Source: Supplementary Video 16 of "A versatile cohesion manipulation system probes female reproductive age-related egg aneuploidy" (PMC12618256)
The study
The authors engineered mice whose meiotic cohesin REC8 carries an FKBP12(F36V)-mClover3 tag, so that the small molecule dTAG-13 can target it for degradation in live oocytes and eggs. They use this to study chromosome behaviour when cohesion is manipulated, alone or with other perturbations.

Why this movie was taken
It is the combined-treatment condition in a four-way set (DMSO or dTAG-13, each with control IgG or CENP-A antibody). A living, metaphase II-arrested mouse egg expressing TRIM21 was treated with dTAG-13 and then microinjected with an antibody against the centromeric histone CENP-A, to target that protein by TRIM-Away. Single panel; grey is H2B-mScarlet, marking chromatin. Confocal time-lapse, one frame every 6 min, printed clock 0 to 240 min; 0 is the start of imaging, not of drug treatment. Scale bar 10 µm. Z-stacks were acquired; whether a projection is shown is not stated.

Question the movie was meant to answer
How are the chromatids arranged over time when REC8 and CENP-A are both targeted, and does this differ from targeting either one or neither?

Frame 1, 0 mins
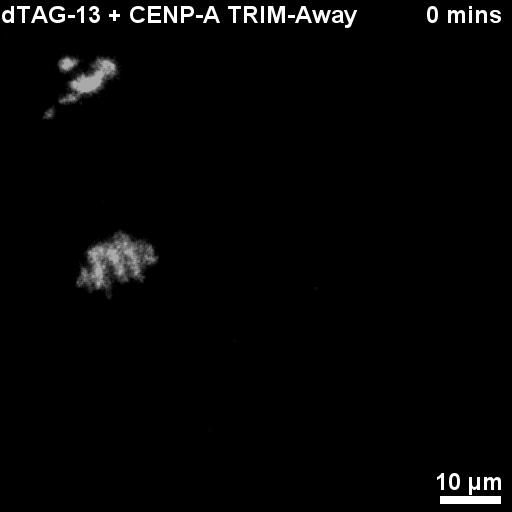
A mouse egg arrested at metaphase II normally holds 20 chromosomes, each a pair of sister chromatids joined near their centromeres by REC8 cohesin. CENP-A nucleosomes mark the centromeres on which kinetochores are built. Spindle microtubules pull sister kinetochores toward opposite poles, and cohesin resists, so tension stabilises alignment at the equator. High CDK1 activity and EMI2-restrained APC/C normally hold this state until fertilisation, when separase cleaves the remaining REC8. Here dTAG-13 bypasses separase by sending REC8 for degradation, while TRIM21 recruits the ubiquitin–proteasome machinery to antibody-bound CENP-A. The experiment therefore asks whether chromatids freed from their sisters behave differently when the centromere is also targeted.

At this start of imaging, the egg's chromatin remains gathered in one irregular, plate-like mass, about 13 µm by 8–10 µm, with roughly parallel ridges and short projections that are probably chromosome arms. No chromatin lies far from it within the egg, so there has been no wide scattering yet, although drug treatment began earlier. H2B cannot show whether sisters are still joined, or how much REC8 or CENP-A remains. The brighter, fragmented chromatin about 30 µm away is probably in the first polar body, though the unlabelled membrane leaves that unconfirmed.

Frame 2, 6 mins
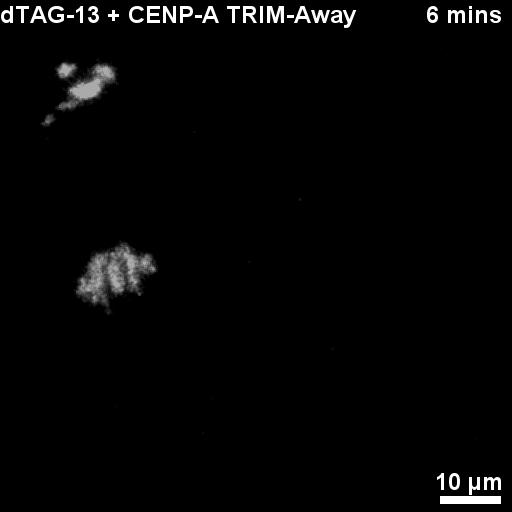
The egg keeps its chromatin together over these six minutes: no chromatid leaves the group, and the mass does not divide into two sets. Its overall dimensions are nearly unchanged. The ridges inside it have shifted slightly, with darker gaps now clearer between them, so individual chromosomes or chromatids are probably making small movements within a crowd that still holds together. A slight change in focal depth could also sharpen those gaps, so they are not evidence that sisters have parted.

The mass lies about 2 µm from its earlier position, but the presumed polar body chromatin moved about 1 µm the same way, so roughly half of this is drift or rotation of the whole egg. The remaining 1 µm or so could be the spindle shifting as a unit or the egg tilting. If REC8 is already depleted, something besides cohesion, probably the spindle, is confining the chromatids for now.

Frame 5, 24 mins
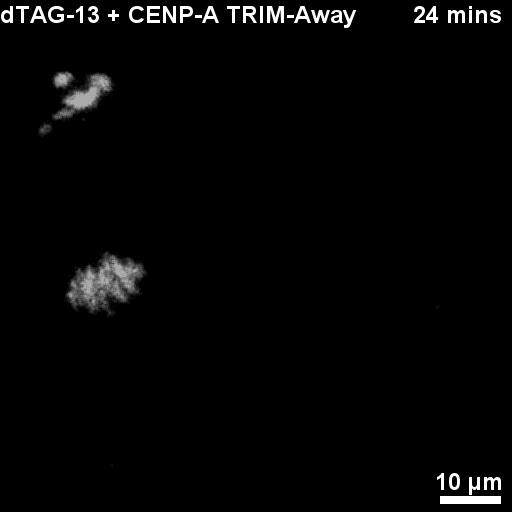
The egg's chromosomes or chromatids are rearranging within the crowd while the crowd itself stays intact. By 18 min the broad parallel ridges and the gaps between them have broken up into a finer, mottled texture, and one arm-like projection at the edge has been drawn in or turned out of view. The polar body fragments keep nearly the same arrangement throughout, so drift of the whole egg does not explain this. Tilting of the spindle or a change in focal depth still could in part, and some ridging is visible again at 24 min.

The mass remains about 13 µm long, with no chromatid leaving and no separation into two sets. If REC8 is gone, freed sisters could be jostling one another through changing microtubule attachments or pushing forces on their arms, and weakened kinetochores might limit poleward pulling. That is a guess, because intact pairs wobbling on a spindle could look similar. Most of the roughly 2 µm displacement is shared with the polar body.

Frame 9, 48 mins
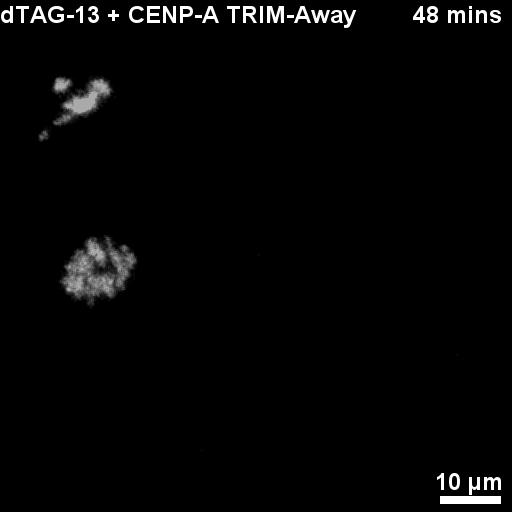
The egg's chromatin turns from an elongated crowd into a rounder ring, about 12 by 11 µm with a dark centre roughly 2–3 µm across. The mass opens and rounds up from about 36 min, and the central gap is clearest at 48 min. The simplest reading is that the spindle has tilted, so its plate is now seen more nearly from a pole. In other mouse oocytes, chromosomes can encircle a central bundle of spindle microtubules, leaving such a hollow.

The chromatin also ends nearly 3 µm closer to the polar body fragments, which keep their arrangement, so the spindle has probably shifted within the egg rather than simply drifted with it. This strengthens the earlier suggestion that tilting explains part of the texture change.

Alternatively, microtubules may be pushing poorly anchored chromatids outward from the spindle core. H2B alone cannot separate these explanations. No chromatid has scattered away, so the group remains confined.

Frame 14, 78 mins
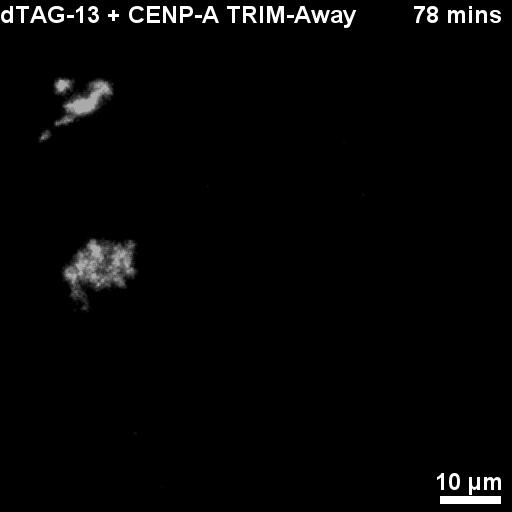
The crowd is losing its even outline, as one strand of chromatin becomes partly separated from its neighbours. The ring with its hollow persists to about 60 min, then fills in, leaving a main mass about 12 by 8 µm. From 66 min a narrow projection emerges on the side away from the polar body, and by 78 min it is a faint strand roughly 4–5 µm long, still joined to the mass. Its tip stays nearly in place while the surrounding edge draws back, so the strand is mostly being left behind rather than racing outward. A second projection, on the side facing the polar body, extends by 72 min and then shortens.

The polar body chromatin barely moves, so this is rearrangement within the egg, probably combined with further spindle tilt. The strand may be one or a few chromatids held by spindle attachments, or simply arms of a chromosome at the edge; H2B cannot tell. Slow, uneven, one-strand displacement differs from an anaphase-like split into two sets.

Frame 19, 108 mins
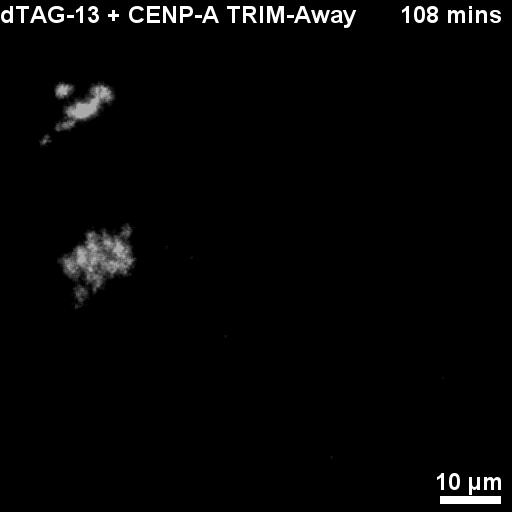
Individual pieces of the egg's chromatin are loosening at the edge, while most of it stays crowded together. The strand facing away from the polar body shortens as the mass shifts over it at 84–90 min. It then becomes a faint knot about 2–3 µm across, almost separated at 96 min, closer to its neighbours at 102 min, and nearly separate again at 108 min. A knob on the opposite, polar-body-facing side becomes distinct from 90 min and projects further by 108 min, so chromatin now spans about 13–14 µm along this direction, up from 12 µm.

The mass first moves about 1 µm away from the polar body, then nearly 3 µm back toward it by 108 min. This time the knot is not simply left behind: from 96 to 108 min it follows by about 2 µm, so it still travels largely with the crowd, probably carried by the same spindle. Such uneven, partly reversible loosening could reflect a few chromatids with unstable or unequal spindle attachments, with cohesion no longer restraining them. Spindle tilt could also bring pieces in and out of view. Either way, no anaphase-like split has occurred: the bulk still moves as one group.

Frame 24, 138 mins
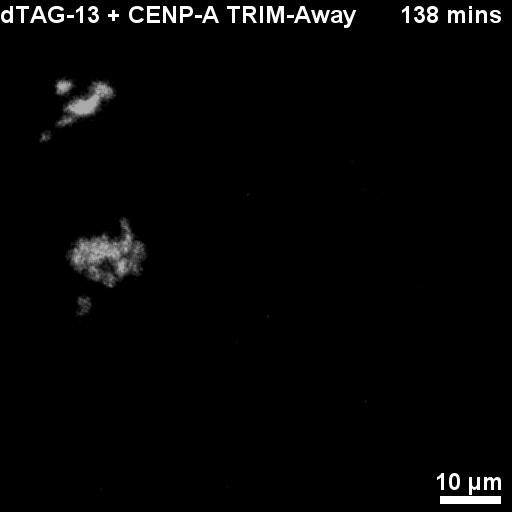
One small piece of the egg's chromatin now lies clearly apart from the crowd: the faint knot, probably one or a few chromatids. At 120 min it is drawn into a thin streak still touching the mass, and by 126 min it is free, elongated to about 4 µm. Over the whole interval it moves about 2 µm away from the polar body, but unevenly: outward by 126 min, slightly back at 132 min, then outward again, leaving a gap of nearly 3 µm by 138 min. Because the bulk ends about as far from the polar body as it began, the knot itself has moved outward rather than simply being left behind, consistent with a spindle attachment or arm-pushing force acting on poorly restrained chromatin.

The knob facing the polar body is drawn back by 120 min. A narrow strand about 3 µm long appears there between 132 and 138 min; whether it is the same chromatin is unclear. Its brevity could mean rapid microtubule-driven movement, or an arm turning into view.

The main mass rounds up and regains a small, off-centre hollow, so the spindle may again be seen nearer end-on. If so, the knot is displaced partly sideways rather than purely poleward. Most chromatin remains confined, with no two-set anaphase.

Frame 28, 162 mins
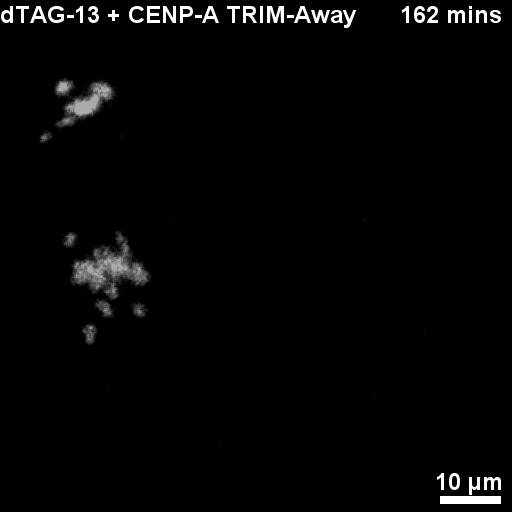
The egg's chromatin crowd now begins to scatter, as pieces about 2–3 µm across leave one by one on opposite sides. Two buds present by 150 min are separate by 156 min, one on the side facing the polar body and one on the far side; another far-side piece is detached at 162 min. With the original knot, this makes four isolated pieces, each probably one or a few chromatids. The main mass shrinks and becomes lobed.

The knot moves nearly 5 µm away from the polar body, then pauses after 156 min. About half of this matches a shift of the mass, while the polar body stays still.

Departures in opposite directions fit unpaired chromatids moving toward different poles, and make the sideways displacement suggested at 138 min less likely. The staggered timing differs from a synchronous anaphase. Residual kinetochores or forces on chromosome arms could drive it; H2B cannot show which. The polar-body-facing strand persists, so it was not a brief excursion.

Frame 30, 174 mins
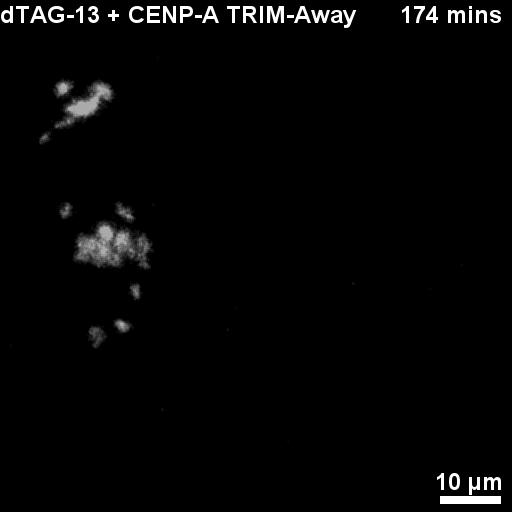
The egg's chromatin separates further along one axis: a fifth piece detaches and the total spread grows from about 18–19 to 24 µm. The strand facing the polar body breaks free by 174 min, while one far-side piece moves nearly 4 µm by 168 min, obliquely and about 3 µm further from the polar body, then stops beside the original knot. The third far-side piece instead follows the main mass toward the polar body, and a small far-side bud merges back into the mass, so detachment is not always outward or final.

The mass shifts nearly 4 µm toward the polar body, which stays still, so part of the widening comes from the bulk leaving the far-side knot behind. The remaining crowd forms a broad band between the two groups, probably with the spindle now seen more side-on. This strengthens the idea of poleward escape, with the two stalled far-side pieces perhaps near a pole. Their uneven behaviour suggests variable microtubule attachments or arm forces, though only chromatin is labelled.

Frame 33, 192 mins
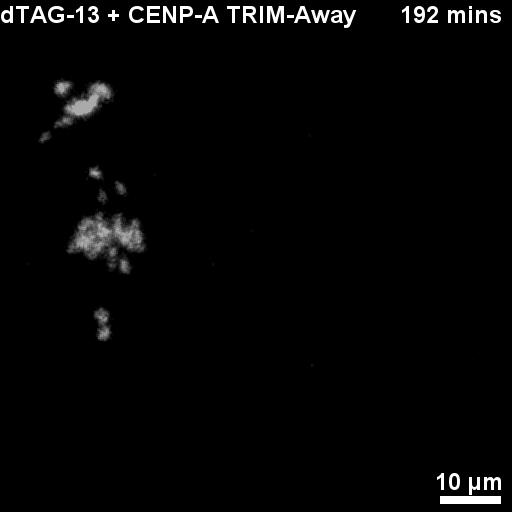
The freed chromatin is spreading into two loose, polar groups, while most stays in an equatorial band. The total span grows from about 24 to 29 µm, close to the length of a mouse metaphase II spindle. This time the growth comes mainly from the polar-body-facing side: one piece travels about 8 µm in 18 min, toward the polar body and inward to the midline. Its neighbour resolves into two pieces, perhaps sister chromatids coming apart, or two that had overlapped.

The two far-side pieces stay distant but line up along the same axis. Convergence at both ends fits tracks narrowing toward spindle poles, although rotation about the spindle's long axis could contribute.

The third far-side piece returns about 4 µm, reaching the edge of the band, so not every departure commits a piece to a pole. The band develops a cleft but remains together. Probably many chromatids there still have balanced or mixed attachments, or are held by forces on their arms; synchronous anaphase is not evident.

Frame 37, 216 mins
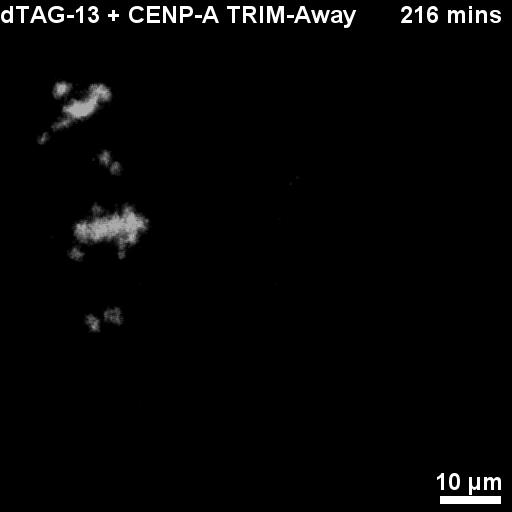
The egg's spindle now seems to sort its chromatin into a tighter equatorial plate and small groups that have nearly stopped spreading. The central band thins from about 7–8 to 5 µm while staying about 12 µm long, and the total span reaches only about 30 µm. Turning edge-on could explain part of the thinning.

Traffic runs both ways. Two pieces facing the polar body advance about 3 µm toward it and close together, while the third falls back to the band's edge. The far-side piece beside the band is drawn in by 204 min, leaving a thin projection, yet a new bud leaves the band's end by 216 min. Opposing poleward pulling and arm-pushing forces would fit this, as would unstable attachments; undepleted cohesin may also hold some sisters together.

The far-side pair swings from end-to-end to side-by-side without returning, so its earlier alignment is weak evidence for tracks converging at a pole. There is still no two-set anaphase.

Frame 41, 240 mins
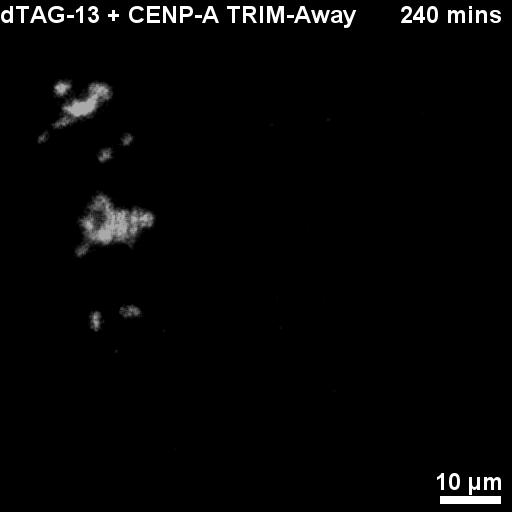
The egg's spindle keeps two small chromatid groups apart, but the tight central band does not last, so the sorting into a tighter plate suggested at 216 min was at least partly temporary. The band thickens from 222 min to about 8–9 µm by 240 min, when chromatin facing the polar body arches around a small hollow. The total span creeps up from about 30 to nearly 33 µm, whereas tilting toward an end-on view should shorten it, so local rearrangement probably contributes to the thickening.

The polar-body-facing pair overlaps at 222 min, then parts to about 4–5 µm with the fainter piece now nearer the polar body, so their order has probably reversed; the far-side pair widens to nearly 6 µm. This further weakens the idea of convergence on focused poles, though rotation about the spindle axis could contribute. The bud stays separate until 234 min, then rejoins the band's edge by 240 min.

After four hours, four outlying pieces remain and most chromatin is still central: partial, uneven scattering without anaphase. Residual kinetochore pulling balanced by arm-pushing forces could explain this, but CENP-A's contribution requires the other three conditions.

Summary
In a metaphase II mouse egg, REC8 cohesin joins sister chromatids and resists spindle pulling, while CENP-A centromeres support the kinetochores that microtubules attach to. Both proteins were targeted here, but only chromatin was labelled, so their loss and the spindle's actions are inferred.

From 0 to about 60 min the egg kept its chromatin in one crowd, which opened into a hollow ring by 48 min, probably through spindle tilt. From 66 min single strands loosened; one small knot nearly separated from 96 min and was clearly apart by 138 min. Several pieces then left in turn, with five outlying at 174 min on both sides of a central band. The spread grew from about 18–19 µm at 162 min to 24 µm at 174 min and about 29 µm at 192 min, then only slowly, to nearly 33 µm at 240 min. Some pieces returned, and the band thinned temporarily by 216 min. At 240 min two outlying pieces lay on each side of the band, without synchronous anaphase.

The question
With REC8 and CENP-A both targeted, the egg's chromatin goes from one crowd (0 and 48 min) to a single detached knot (138 min), scattering in both directions (174 min), and two small groups flanking a persistent central mass (240 min). Scattering is therefore progressive, uneven and partly reversible. Whether the pieces are single chromatids is unproven, because H2B shows neither centromeres nor sister pairing.

This egg does differ from the one egg shown for each companion condition. With neither protein targeted (DMSO and IgG), the chromatin changes shape and even opens hollows, but stays within about 12–14 µm for four hours. With CENP-A alone targeted, it also stays within about 12–14 µm, with only short projections. With REC8 alone targeted (dTAG-13 and IgG), a plate persists and one small piece repeatedly leaves and returns, with a spread of at most about 15 µm. So in this set only the double-targeted egg scatters widely. That fits a combined effect, but does not prove one: another egg of the study, given dTAG-13 alone, scattered on both sides to about 34 µm within 200 min. Many eggs, and measurements of remaining REC8 and CENP-A, are needed.

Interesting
1. The egg holds nearly all its chromatin together for over two hours, and most detachments then fall between about 150 and 174 min. Cohesion or attachments may have to weaken past a threshold. The timing is clear; the cause is a guess, since treatment began before imaging. REC8-mClover3 could be followed alongside H2B from drug addition.

2. Some pieces leave and then return: the third far-side piece rejoined the band by 204 min, while the far-side pair never came back. In mouse eggs with partly degraded REC8 and normal CENP-A, about 62% of scattered chromatids realigned within 3 h, and fewer did when F-actin was disrupted [PMC9858517]. So returning is not peculiar to CENP-A loss, although lasting escape might be favoured by it. Kinetochore and microtubule labels could be tracked in 3D, and the fraction realigning compared with dTAG-13 plus IgG.

3. Most chromatin stays central, with small groups on both sides. Merotelic attachments, arm forces or residual cohesin could hold it there; more than 20% of attachments in normal metaphase II mouse eggs are already merotelic or lateral [PMC6680117]. Some kinetochore function probably remains, since CENP-A TRIM-Away in other mouse oocytes left about a fifth of the protein [PMC13679647], and kinetochore-free DNA beads in mouse eggs moved poleward in anaphase but not in metaphase [PMC2664963]. Retention is clear; its cause is not. Centromere counts and REC8 staining in chromosome spreads would test for residual cohesion, and cold-stable microtubule staining would test for merotely.

